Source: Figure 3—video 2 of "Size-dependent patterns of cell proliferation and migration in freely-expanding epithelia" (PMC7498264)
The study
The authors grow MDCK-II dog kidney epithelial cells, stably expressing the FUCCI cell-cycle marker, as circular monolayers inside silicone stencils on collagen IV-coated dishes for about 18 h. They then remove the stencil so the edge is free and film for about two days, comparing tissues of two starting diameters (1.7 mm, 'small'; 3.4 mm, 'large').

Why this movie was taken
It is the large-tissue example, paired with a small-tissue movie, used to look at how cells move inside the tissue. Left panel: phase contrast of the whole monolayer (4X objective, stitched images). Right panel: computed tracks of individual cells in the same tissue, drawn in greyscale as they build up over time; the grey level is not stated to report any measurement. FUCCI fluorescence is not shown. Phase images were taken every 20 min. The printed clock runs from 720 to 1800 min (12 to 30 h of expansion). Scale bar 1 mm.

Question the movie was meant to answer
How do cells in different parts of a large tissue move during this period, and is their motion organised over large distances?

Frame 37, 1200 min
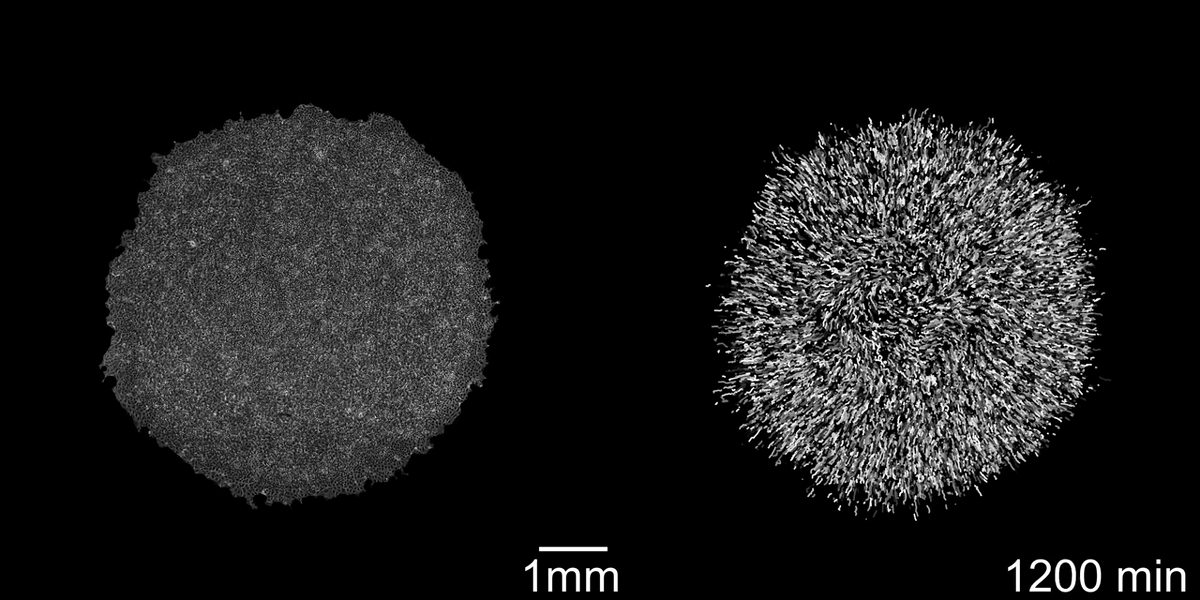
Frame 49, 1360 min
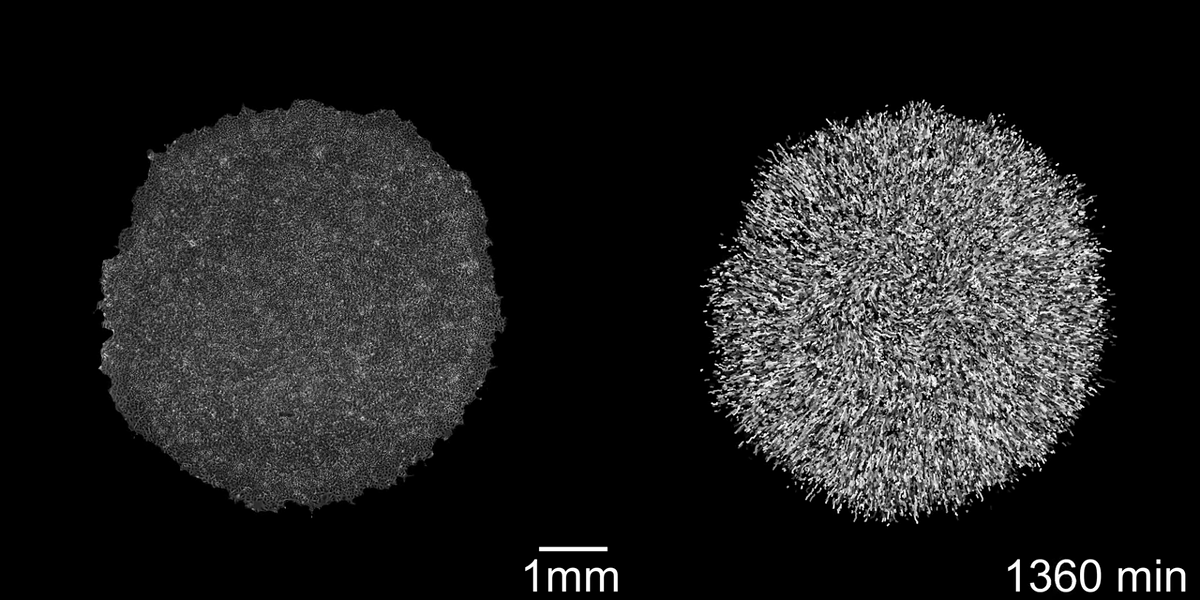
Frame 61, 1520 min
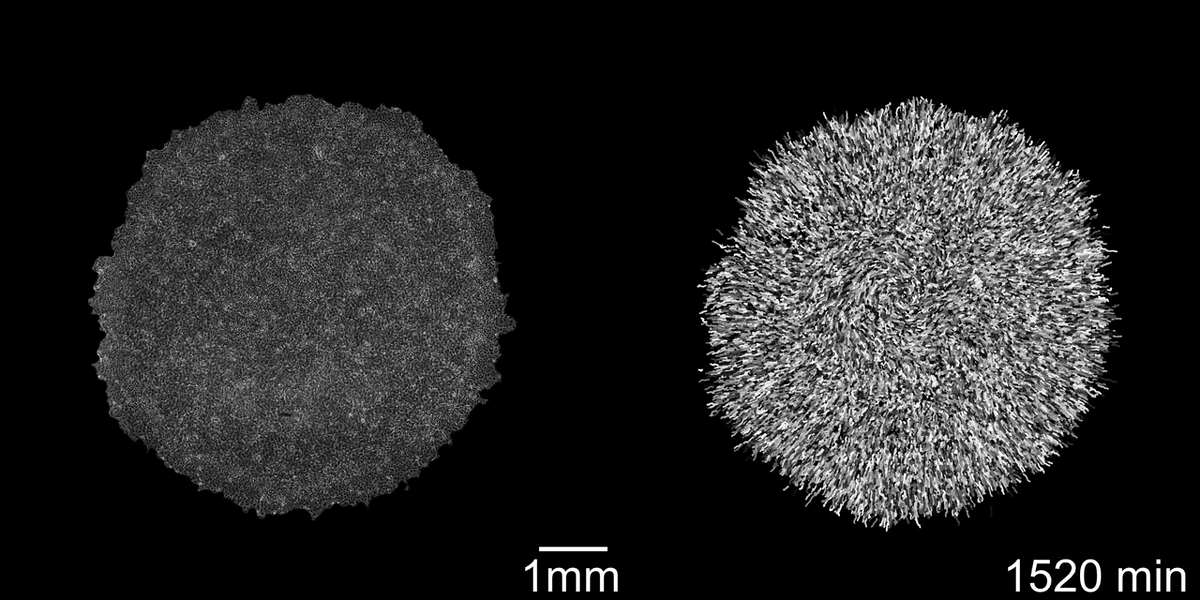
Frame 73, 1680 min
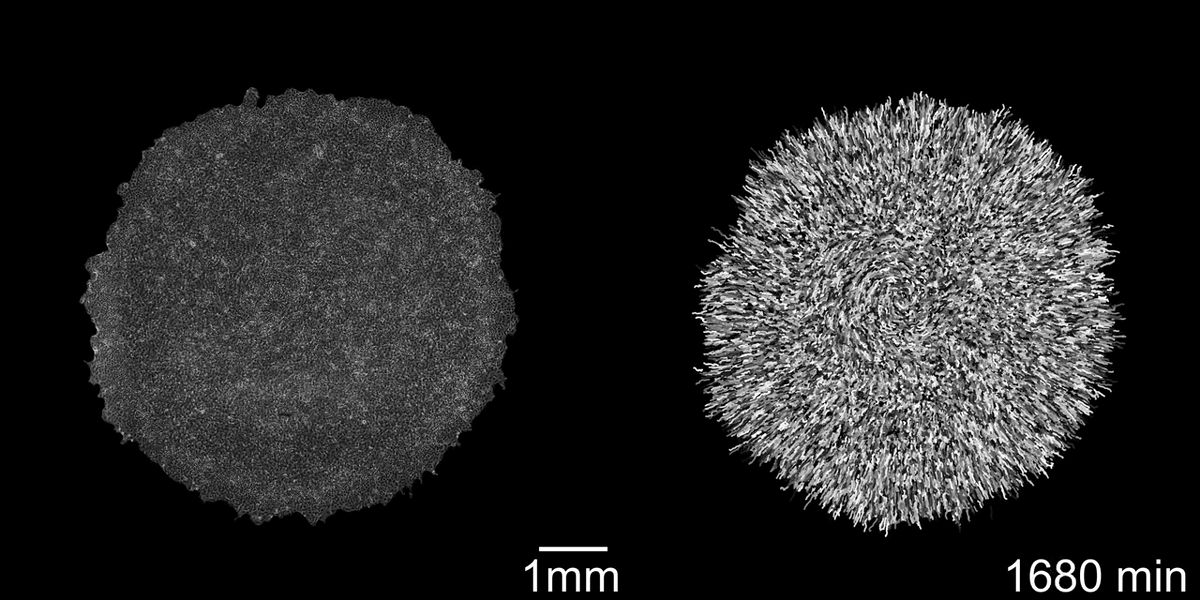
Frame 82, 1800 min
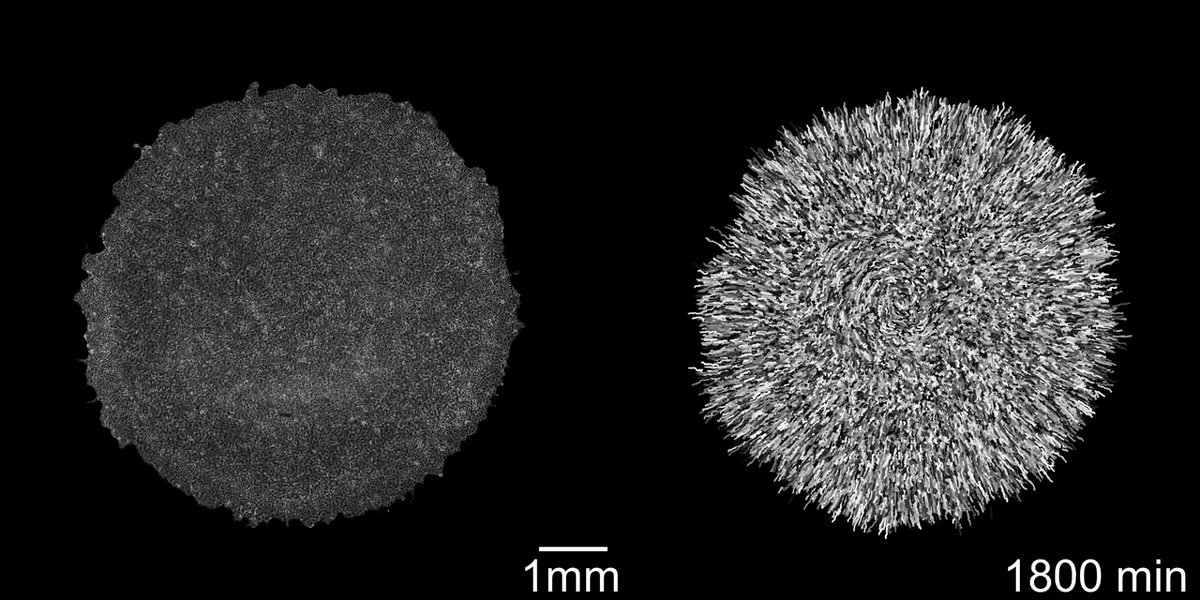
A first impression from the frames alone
Outward flow of the intermediate cells collapses while the core inside them keeps turning. Seen (notes' measurements): outward speed in this ring falls from about 10 µm/h to 2-5 µm/h by 1520 min and to about 0-3 µm/h by 1680 min, while core turning falls only from about 14 to 12 and then 10 µm/h. Inference: if crowding simply made all interior cells immobile, the core should quiet at least as much as the ring. Losing radial flow first suggests that the outward pull or cue no longer reaches the ring, or that the ring jams separately. The movie cannot distinguish these.

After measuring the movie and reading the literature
Ring stops flowing outward while core keeps swirling
In one large sheet of kidney cells, those midway between centre and edge stopped streaming outward at about 20-25 hours while a central whirlpool turned on for several hours more, a pattern the authors' own averaged maps already contain.

Cause is untested: density, cell cycle and traction in this tissue cannot be read from the movie, and blocking division was not possible. The full pattern appears in 1 of 3 tissues I measured; the other large tissue shows the opposite order.

The observation itself is real in this movie. After removing repeated frames, I measured flow with a method that recovered a known added shift. Outward speed in the ring falls from about 16.5 µm/h at 1100 min to 2.4 at 1500 min. Core turning stays near 16-17 until about 1580 min and then falls to 9 by 1740 min. The order holds about the true swirl centre and across three time lags, and all ring sectors slow without a step at 1280 min. The printed scale bar seems about a fifth too short, which changes the values but not the order.

What survives is rotation, not motion in general: the core loses its outward flow about two hours after the ring. Nor is the ring simply left behind by the advancing edge. Flow changes little within 0.5 mm of the edge but falls by more than half at 1.0-1.25 mm.

Loss of ring outflow occurred in all three tissues. In the large tissue of Figure 1-video 1, without a strong vortex, it came at about the same age, but the centre was slow before the ring. The ring-first order therefore seems to need a vortex, on one example each way.

The reader argued that crowding should quiet the core at least as much as the ring. The paper's maps weaken this: vortices sit in low-density patches, and density rises earlier at 1-1.5 mm than at the centre. As a substitute for density I followed area change along cell paths. The swirl core had dilated more than the ring by 24 h, 0.38 against 0.22, so it should be less crowded if growth was equal. One result goes against this account: in the other large tissue the centre also dilated slightly more, 0.26 against 0.21, yet was slow first. Less crowding may help a vortex last, but does not alone decide which region moves. A shortened reach of the edge's pull remains possible.

The paper describes the retreat of radial flow and plots, for 16 large tissues, a slow patch at 0.8-1.5 mm from 24-28 h with a faster centre and a core vortex that fades later. Density-dependent slowing in MDCK sheets is known. Confirmed, already in the source, low further interest.

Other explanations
(1) The edge's pull or cue loses reach independently of density, about 20%. For: outflow depth shrinks while rim speed barely changes. Against: nothing decisive; no traction or polarity data, and higher friction in a denser sheet looks the same.
(2) The ring jams at a density threshold, density being the first cause, about 15% as a stand-alone cause. For: Figs 4A and 5E; PMC5990758. Against: the onset of density rise cannot be timed here; in the other large tissue's FUCCI movie the red share in the ring is not above the centre's at 20-27 h (0.53-0.57 v 0.61-0.62), though this is a crude intensity ratio.
(3) The vortex blocks or diverts ring outflow, about 4%. For: the sector that turns negative lies on the upper-left side near the off-centre vortex. Against: the same loss of outflow in a tissue without a strong vortex.
(4) Artefact of centre, drift, registration or PIV, about 1%. Against: injected shift, lag, sector and drift checks. Still, the independent track-panel check failed to inform.

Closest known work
NEAREST: PMC7498264 (source; opened). Same experiment and movie; plots radial-flow retreat, the mid-radius speed minimum with a faster centre, the fading vortex and low density at vortices. Left as new: only the hour-by-hour order in one tissue, the loss of outflow in the core about 2 h after the ring, and the per-tissue comparison with a large tissue lacking a strong vortex.
PMC5990758 (opened): MDCK strips; bulk velocity depends on density irrespective of distance to the front and reaches zero near 5000 cells/mm2; division leads to jamming. Differs: strips, division mostly blocked, no vortex.
PMC11947467 (abstract opening only): continuum model of migration with tissue crowding; whether it treats this order was not checked.
PMC4686989 (abstract opening only): velocity-aligned polarity sustains rotation under confinement; not an expanding sheet.
PMC4831833 (abstract opening only): stencil shape and edge speed, not interior flow.

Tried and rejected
Track panel as an independent check: uninformative, panel saturates. Edge recession alone: rejected, flow at fixed depth of 1 mm or more also falls. Wrong swirl centre: rejected by re-centring. Registration or tracking step near 1280 min: none. A strong vortex is needed for the collapse: rejected by the other large tissue. Special G1 arrest in the ring: not seen in a crude colour ratio. Greater dilation by itself keeps a core moving: not supported, the other large tissue contradicts it. A first version of the dilation script failed on a syntax error. Counting cells in this movie: not possible at 1-2 px per cell.

